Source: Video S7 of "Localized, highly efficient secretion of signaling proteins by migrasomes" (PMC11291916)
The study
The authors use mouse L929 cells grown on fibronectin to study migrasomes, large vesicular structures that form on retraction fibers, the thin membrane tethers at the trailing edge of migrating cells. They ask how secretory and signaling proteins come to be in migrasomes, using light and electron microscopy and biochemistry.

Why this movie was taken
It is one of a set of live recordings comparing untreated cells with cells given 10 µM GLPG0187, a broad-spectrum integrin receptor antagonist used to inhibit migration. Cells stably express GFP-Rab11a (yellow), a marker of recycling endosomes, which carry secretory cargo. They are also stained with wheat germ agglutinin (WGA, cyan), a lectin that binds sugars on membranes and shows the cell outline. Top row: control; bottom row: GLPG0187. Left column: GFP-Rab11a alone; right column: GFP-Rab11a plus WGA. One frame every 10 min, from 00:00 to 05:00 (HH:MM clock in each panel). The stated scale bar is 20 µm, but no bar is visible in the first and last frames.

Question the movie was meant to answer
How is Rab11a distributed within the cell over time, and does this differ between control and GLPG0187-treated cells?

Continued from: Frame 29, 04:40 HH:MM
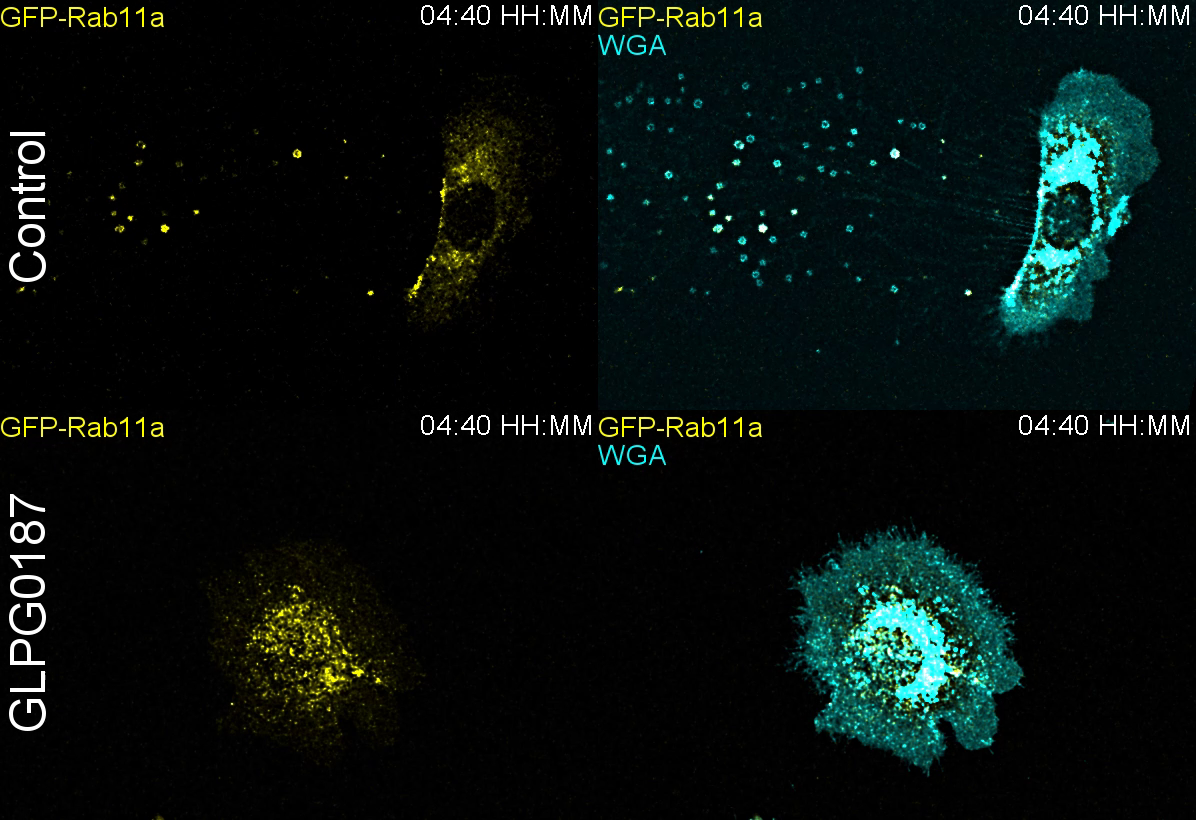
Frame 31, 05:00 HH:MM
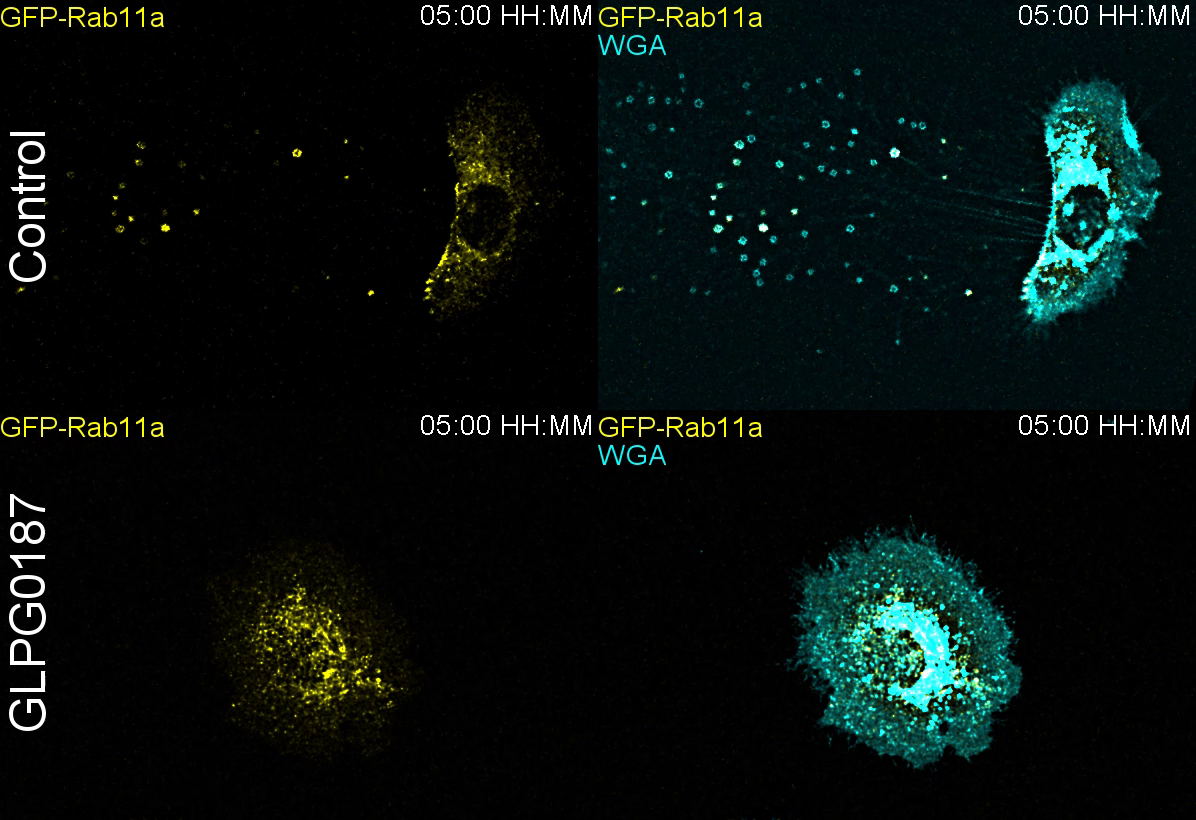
The control cell ends the movie with its rear Rab11a still loaded but being divided into smaller units. As the rear edge advances, the lower-rear band breaks by 05:00 into a row of bright Rab11a- and WGA-positive clusters along the corner, probably at fiber bases where the membrane is held back. They remain attached, so they may be shed or reabsorbed. The outer vesicle stays fixed, while a faint Rab11a speck just behind the middle rear is too small and brief to call a release.

At the front, two lobes spread by 04:50, the larger carrying only a faint Rab11a haze, and largely collapse by 05:00 into WGA-rich folds without clusters.

The treated cell closes most of its notch, but Rab11a stays gathered on that side of its center, still mostly well inside the margin. It has drifted that way by only about a tenth of its diameter in five hours, leaving fine WGA spikes on the opposite margin with no Rab11a clusters, whereas the control has moved more than its starting width. Over five hours, lasting rear accumulation and leaving behind appear only in the migrating cell. With one cell per condition, and integrin block affecting adhesion as well as migration, this cannot show which of the two Rab11a capture requires.

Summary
A migrating cell pushes lamellae forward through integrin-based adhesions and pulls its rear off fibronectin, drawing retraction fibers on which migrasomes swell. Rab11a marks recycling carriers that can deliver cargo to chosen parts of the surface. The control cell moves persistently in one direction for five hours, by more than its starting width, although its front shows new lobes in nearly every ten-minute frame. Its Rab11a is divided between puncta in the body and changing clusters at the rear: an upper band at 01:20, concentrated sites from 02:00 to 02:20, a brief upper patch at 02:50–03:00, lower clusters from 03:10, and a row at fiber bases at 05:00. Some clusters stay put as the edge advances, around 00:30–00:40, 02:40 and 04:00, and these are probably young migrasomes. Their inner neighbors, still attached, travel back with the edge and appear to be reabsorbed, so loading does not guarantee release. Many other vesicles swell later on the old trail with little Rab11a. The GLPG0187-treated cell remains spread, drifts by only about a tenth of its diameter and remodels its margin, but gains no lasting rear, fiber trail or lasting edge clusters. Its Rab11a rearranges around the center.

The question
The movie answers the descriptive question clearly for these two cells. In the control, Rab11a keeps collecting at the retracting rear and in some vesicles left behind (00:00, 01:20, 04:00, 05:00), although rear signal thins between loading episodes, as at 02:40. In the treated cell less than 2% of the brightest Rab11a lies in an outer rim covering about a fifth of the cell, against roughly 20–45% in a similar rim of the control. The exceptions are a faint edge row at 00:10–00:20 and a late shift toward one side by 05:00.

The cause is answered only partly. There is one cell per condition, treatment is already in effect at 00:00, and integrin block alters adhesion as well as migration. In the companion recording of Rab8a, TSPAN4-labelled fibers surround the treated cell while Rab8a stays near its nucleus, which suggests that fibers alone do not draw carriers. Ten-minute sampling cannot show carriers travelling to the rear, and Rab11a does not itself show cargo secretion.

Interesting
Vesicles on one trail seem to arise in two ways. Rab11a-bright ones come off the rear edge already loaded. Most others swell one to two and a half hours after the edge has passed, with little Rab11a from the start: countable WGA vesicles rise from about 14 to 64, while Rab11a-bright ones stay near ten. I am fairly sure of the difference, less of its cause. Swellings may bud from fibers by membrane tension before being stabilized, as in the two-stage formation seen in other cells [PMC9950420]. Fast imaging with TSPAN4 and a secretory cargo could follow each vesicle from birth.

Released vesicles age unevenly. The one left at 02:40 enlarges until about 04:00, gaining both Rab11a and WGA. An older one loses about half its Rab11a as its WGA ring widens, and another stays bright throughout, so bleaching alone is unlikely. Carriers may keep arriving along some fibers and fuse, or vesicles may swell or leak. I am moderately sure of the changes, though the brightest signals are clipped. Electron microscopy of tracked vesicles and a pH-sensitive cargo reporter could separate these.

Rear loading shifts from upper to lower sites while the overall direction persists. Local adhesion or tension may capture carriers. This is tentative from one cell. Traction imaging, adhesion markers and micropatterned fibronectin, or inhibiting contractility with integrins intact, would test it.

